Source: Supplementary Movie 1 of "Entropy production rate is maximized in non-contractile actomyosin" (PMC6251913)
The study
The authors build an actin and myosin network in vitro from purified proteins on a supported phospholipid bilayer, vary the myosin activity, and measure filament order, motion and energetics. There are no cells.

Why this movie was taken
It is part of the basic description of how the actin layer is assembled, before myosin is used. Stabilised F-actin (about 2 µM, part labelled with Alexa Fluor 568) is crowded to the bilayer surface by 0.25% methylcellulose; filaments are not attached to the membrane. Left: F-actin fluorescence, in grey. Middle: heat map of the local nematic order parameter, labelled <q> (0 to 1), computed from the actin image by comparing filament orientation in each small window (3.5 µm) with its 8 neighbours; 1 is perfect alignment, 0 corresponds to 45° differences. Right: graph of <q>, presumably the average over the field, against time in seconds. The printed clock (min:s) runs from 00:00 to 12:40, about 10 s per frame. Scale bar 10 µm. The absence of myosin is inferred from the text.

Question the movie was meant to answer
How do the amount and arrangement of F-actin at the bilayer surface behave over time under crowding?

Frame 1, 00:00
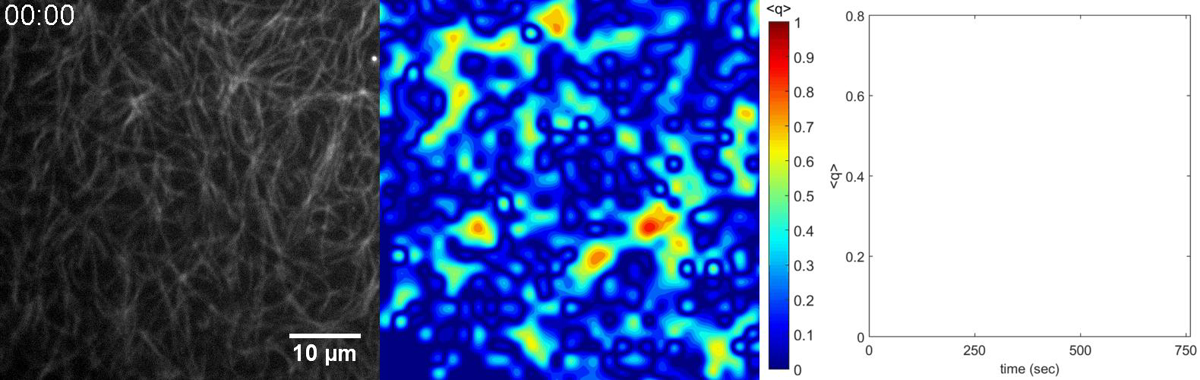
Purified actin filaments are being packed into a thin layer on a fluid lipid bilayer. Stabilised filaments should neither grow nor shrink appreciably, so actin should accumulate by the arrival of existing filaments from solution. Methylcellulose drives this by depletion: the polymer coils gain free volume when filaments lie against the membrane or against one another. Because nothing anchors the filaments, they can slide and turn over the lipid. F-actin is stiff over roughly 10 µm in other work, so as the layer fills, neighbours should increasingly hinder each other's rotation, and alignment becomes the way to pack. With no myosin apparently present, the movie tests how much order crowding and thermal motion produce alone.

At the start, the layer is sparse and largely disordered. Gently curved filaments or thin bundles cross at many angles with dark gaps between them, and a few converge into brighter, aster-like foci, probably chance overlaps or small clumps bundled by depletion. Local order is mostly below about 0.3, with only scattered patches a few micrometres wide reaching 0.7–0.9, where neighbours happen to run parallel. In the sparsest areas, weak signal makes the measured orientation less reliable. The graph is still empty, so no trend can be read yet.

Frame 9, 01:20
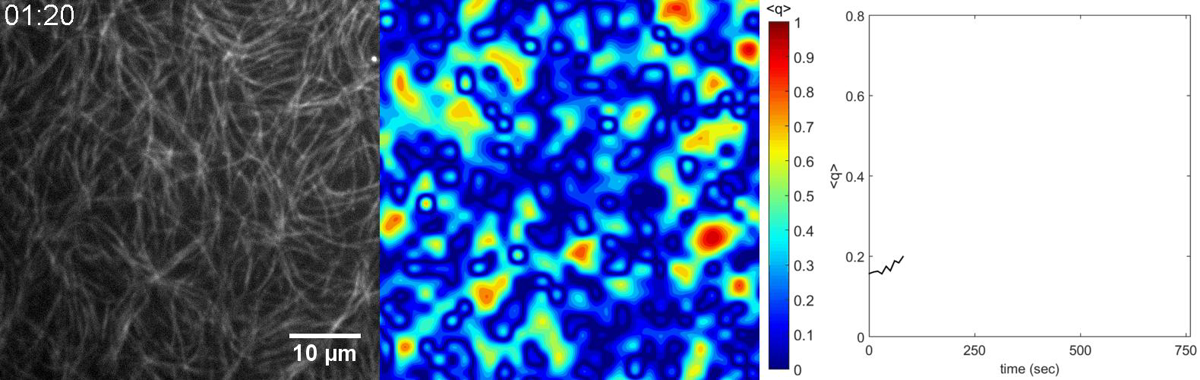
More filaments are settling into the surface layer, and crowding is only beginning to align them. Actin fluorescence rises by about a third, as expected if methylcellulose keeps pressing filaments from solution onto the bilayer. Filaments and gaps brighten in the same proportion, so sharper focus does not explain it. Mean order stays near 0.16 for about 30 s, then climbs unevenly to about 0.20, a small rise but larger than its step-to-step jitter.

Well-aligned patches do not last: most appear, move or vanish within 10–20 s. Local filament direction typically changes by nearly 20° in 10 s, so unanchored filaments are probably still free enough to slide and rotate out of register, although noise in the orientation measurement adds to this turnover. At least two aster-like foci, by contrast, persist for roughly 30 s or more, which weakens my earlier suggestion of chance overlaps. They are more likely depletion-bundled clumps or sticky spots on the bilayer, and filaments splaying from them would work against local alignment.

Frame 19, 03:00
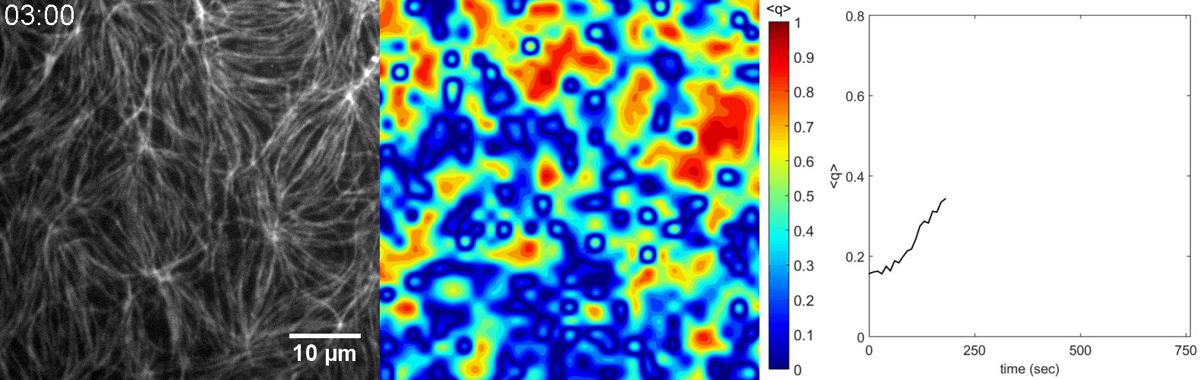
The actin layer is now crossing from merely crowded to locally aligned, and order is building faster than before. Mean <q> rises from about 0.20 to 0.34, most steeply around 100–120 s, then continues in uneven steps. The layer also becomes brighter and more densely filled, consistent with continued depletion-driven arrival. Each added filament probably leaves its neighbours less room to rotate, so they lie side by side. Depletion bundling likely contributes too, since many strands look thicker and straighter; in bulk actin, methylcellulose above about 0.2% gathers filaments into bundles (PMC2443286).

Aligned patches still shift between frames, but they now merge into domains roughly 5–10 µm across, mainly in the upper part of the field. Order stays patchy in the lower, central region.

Several foci persist, and one toward the right becomes a stronger hub with filaments fanning outward. My earlier view that they simply oppose alignment was too broad: direction changes sharply at their cores, but farther out the filaments run in nearly parallel, curved arrays. Whether sticking or bundling holds these foci remains unclear.

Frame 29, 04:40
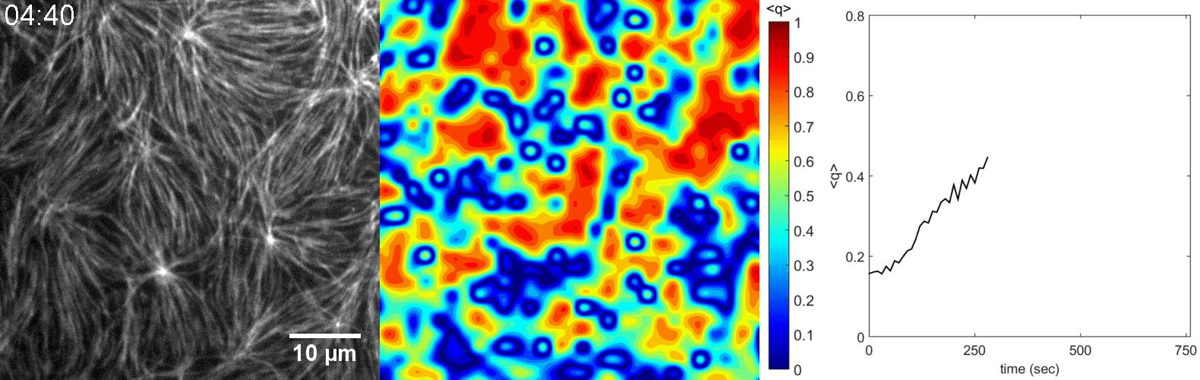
Filaments continue to align with their neighbours, now organised around a few long-lived centres. Mean <q> rises from about 0.34 to 0.45, less steeply and with more back-and-forth than before. Actin fluorescence rises by nearly a fifth and the surface is more evenly covered, so continued crowding probably favours side-by-side packing, although some of the gain could come from filaments being easier to resolve.

The main foci stay within a micrometre or two of their positions for 100 s, which favours pinning to sticky bilayer spots, though dense neighbours could also cage them. Between foci, filaments run in smooth, curved arrays. Around the left and right-hand foci, filament direction turns by only half a turn, so these are mostly one-sided fans, like +1/2 defects in a liquid crystal, rather than full asters. The lower focus looks more star-like, but its surroundings are too disordered to class.

The arrays now largely keep their layout: direction at a given place changes by about 9° in 10 s, half as much as in the first minute. Mapped patches still appear and vanish within 10 s, so measurement noise or small reorientations probably account for much of the remaining turnover.

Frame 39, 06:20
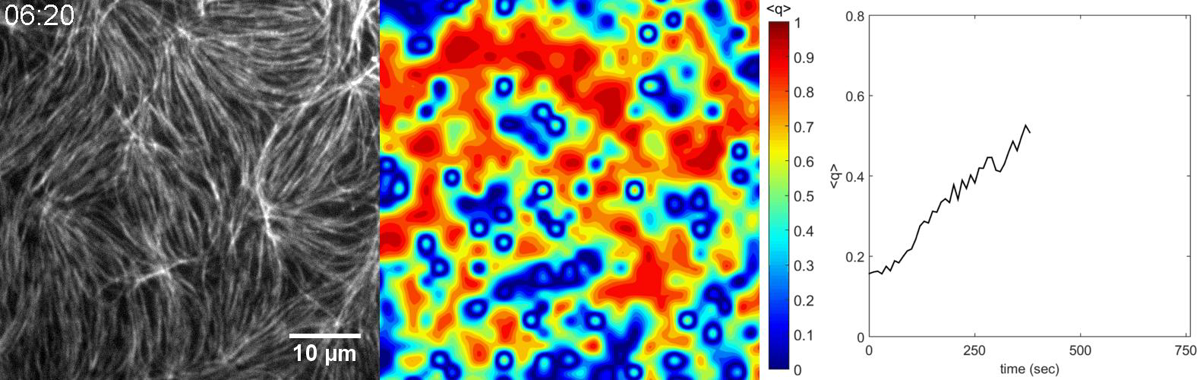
The filaments keep aligning while the layer goes on thickening more slowly. Actin fluorescence rises by roughly a tenth, so late arrivals as well as rearrangement may contribute. Mean <q> dips from about 0.45 to 0.41 near 300–310 s, then climbs to about 0.51–0.52. The actin image is fainter but no softer by the end of the dip, and filaments turn no more than usual, so a weaker signal explains it better than real disordering or lost focus.

Filaments in the upper field now form a nearly continuous aligned domain more than 20 µm across, so neighbouring arrays are joining. The remaining disorder retreats toward the foci and the seams between arrays.

The focus cores are also changing shape: the lower one stretches, with some fluctuation, from a point into a short bar, a shape it also had around 02:00, and the right-hand one becomes a curved ridge. Filaments there are probably sliding into side-by-side bundles, which would ease sharp splay. Around the ridge the direction still turns by half a turn, so the core changes without changing the defect. This reshaping argues against rigid pinning at a single point, which I favoured earlier.

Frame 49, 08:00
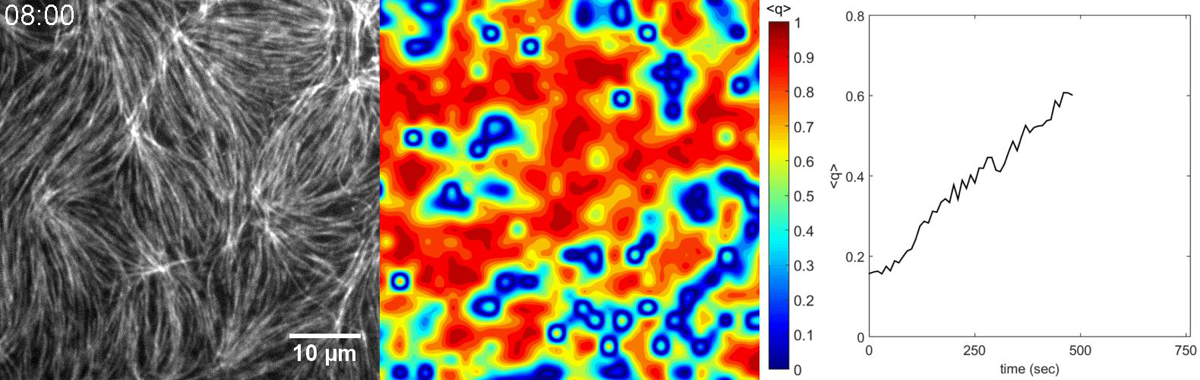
The filament layer keeps ordering on the map, but in a step rather than a steady climb. Mean <q> stalls near 0.52–0.54 until about 430 s, rises to about 0.60 within some 30 s, then levels off briefly. No burst of filament rotation goes with the step: directions change by the same 7–8° per 10 s as before. Actin fluorescence rises by about 15% over the interval, so more filaments, and a clearer signal from them, probably explain part of the rise, with small rotations adding to it. Aligned filaments now span most of the upper and central field, and low order is concentrated near several foci and along a seam at lower right, where differently oriented arrays meet.

The foci stay in place but remodel differently. The upper-central one tightens into a bright node with strands converging on it, the lower one remains a short bar, and the right-hand ridge loosens back into a fan. That reversal weakens my idea that the cores bundle progressively to relieve splay; unanchored filaments are probably being exchanged or rearranged around long-lived centres. So far, filaments relax locally while the large-scale pattern persists.

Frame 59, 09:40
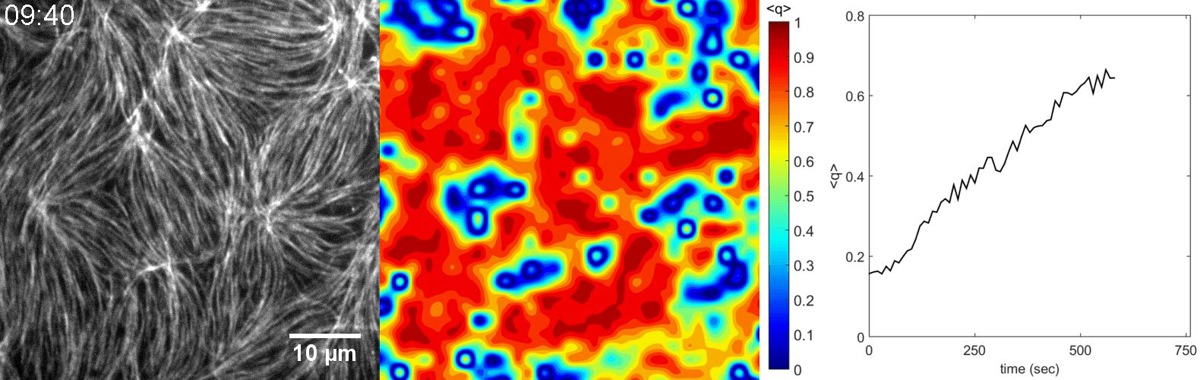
Filaments are still coming into register, but the gain is slowing. Mean <q> rises from about 0.60 to 0.64–0.65, roughly half the previous interval's increase, and swings by about 0.04 between neighbouring time points from 520 s on. Actin fluorescence is level overall, so slow rotation and sliding in a crowded layer probably account for the small net gain. Much of it is in the lower right, where the long seam between arrays shrinks to shorter low-order patches as filaments there align.

Low order is now left mainly around the lower and right-hand foci, and where arrays fanning from the left, upper-central and lower foci meet. That meeting zone keeps returning to low order near the same place. Around it, filament direction turns by half a turn in the sense opposite to the left and right-hand foci, so it holds a −1/2 defect, and the lower-right seam holds another. Passive actin layers on bilayers under methylcellulose form stable +1/2 and −1/2 defects in other work (PMC9894751). Neither sign can be smoothed away alone, so such trapped defects may be starting to limit order, though a plateau is not yet established.

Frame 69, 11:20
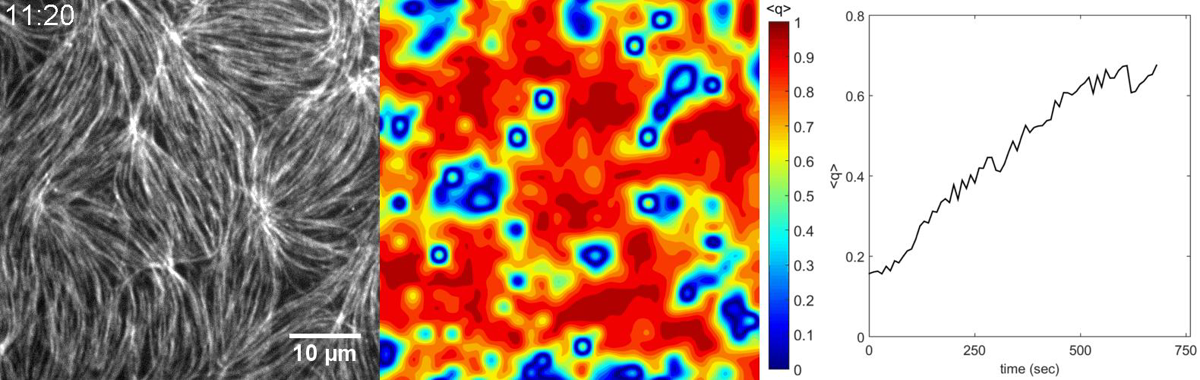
The filament layer is approaching a limit to its ordering. Mean <q> reaches about 0.67 near 610 s, drops abruptly to 0.61, then recovers to about 0.67 by 680 s, so there is little net gain beyond the recent fluctuations. The drop takes about 10 s and scatters low-order spots across the left and lower field, where actin looks softer. The arrays keep their layout and filament directions change no more than in any other 10 s, so a brief focus or signal change is likelier than real disordering.

The left, upper-central, lower and right-hand foci all persist, and the right-hand one gathers again from a loose fan into a compact, elongated node. Two low-order zones between foci also persist. One is the −1/2 defect where arrays from the left, upper-central and lower foci meet. The other lies between the lower and right-hand foci, where a thin strand from the lower focus runs across the arrays. Crossing or incompatible arrays, as well as focus cores, therefore hold residual disorder. Thermal motion probably removes these defects too slowly to matter here.

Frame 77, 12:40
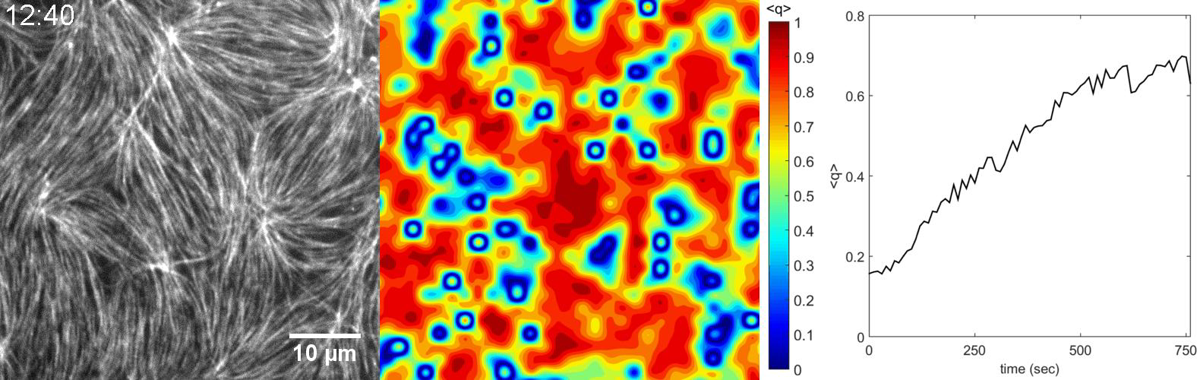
The filament layer is near its ordering limit, though still creeping up: mean <q> rises from about 0.67 to 0.70 by 740–750 s, then falls to about 0.63 in the last 10 s. That fall scatters low-order spots across much of the field while the gaps between filaments brighten, the image loses contrast and the arrays keep their layout and directions, so out-of-focus haze is likelier than real disordering.

The main foci hold their places. The upper-central core loosens into a fan, but the strand linking it to the focus above remains; it has been visible on and off since about 05:40 and is probably filaments bundled by depletion. The conflict zones between foci recur but split, shrink and re-form within tens of seconds, while the half-turn of direction around the main ones persists.

Overall, with no myosin apparently present, crowding raises mapped local order about fourfold. Most of the pattern forms while filaments accumulate in the first 4–5 minutes; afterwards the layer thickens and filaments adjust only slightly. It does not produce one common direction: domains curve around long-lived foci, probably because removing them needs coordinated reorientation of many hindered filaments.

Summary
Stabilised actin filaments form a dense, locally aligned layer on a lipid bilayer. Methylcellulose, by depletion, should press them onto the surface and against one another, and since nothing anchors them they can slide and turn. At 00:00 the layer is sparse and crossed at many angles. Mean <q> stays near 0.16 for about 30 s, then reaches 0.34 by 03:00 and 0.45 by 04:40 as the layer brightens and fills, probably because arriving filaments restrict their neighbours' rotation. The large-scale pattern is then largely set: from 04:40 to 12:40 filament direction typically shifts by only about 12°, little more than its flicker between frames. Actin signal keeps rising until about 08:00, and <q> reaches about 0.51 at 06:20 and 0.64 at 09:40, so late arrivals, clearer signal and small adjustments probably all contribute. Aligned patches a few micrometres wide merge into domains over 20 µm across. Gains then slow: <q> peaks near 0.70 at 740–750 s and ends near 0.63, a drop that coincides with a hazier image and unchanged arrays. Filaments still curve around long-lived foci: those about 6 µm apart agree better with time, those 15 µm apart hardly at all, so local order never becomes one common direction.

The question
The movie answers this partly. Under crowding, recorded actin signal roughly doubles: about 1.5-fold by 03:00, 1.8-fold by 04:40 and 2.2-fold by 08:00, then nearly level. Mapped local order rises about fourfold over roughly 12 minutes (03:00, 06:20, 09:40), while domains remain bent around foci (12:40). The arrangement is answered fairly clearly, but a firm plateau is not shown. The amount is less certain: no density is plotted, and background haze or display scaling could affect brightness. Short dips in <q> occur without extra filament rotation and tend to follow filament contrast, so the map partly reports signal quality and may overstate the later gain. Without a low-methylcellulose control, the movie cannot show that crowding causes the change, and the absence of myosin is inferred.

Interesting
1. Aster-like foci last most of the movie, apparently without motors, while their cores change shape. Similar foci stud the actin layer at the start of Supplementary Movie 3 of the same paper, before any myosin is shown, which favours a passive origin. They could be sticky bilayer spots, actin clumps or caged defects. Persistence is clear; the cause is not. Imaging labelled lipid and bleaching the cores would test for membrane defects and filament exchange.

2. Opposite defects trap disorder between the foci. Direction turns by +1/2 around the left and right-hand foci and by −1/2 where arrays from different foci meet, from about 02:30–04:40 to the end. Passive actin layers elsewhere also form stable half-integer defects (PMC9894751). I am fairly confident of these signs, but not of the defect type at the lower focus. Longer recording would show whether pairs ever meet and annihilate.

3. Mapped order keeps rising after the pattern is set. This could be slow ageing of a crowded layer, continued arrival or clearer signal. I am only moderately confident that ageing contributes; the gain after about 08:00, when signal is nearly level, is its best evidence. Washing out free filaments while keeping methylcellulose, with sparse single-filament labelling and fixed focus, would separate rearrangement from arrival.

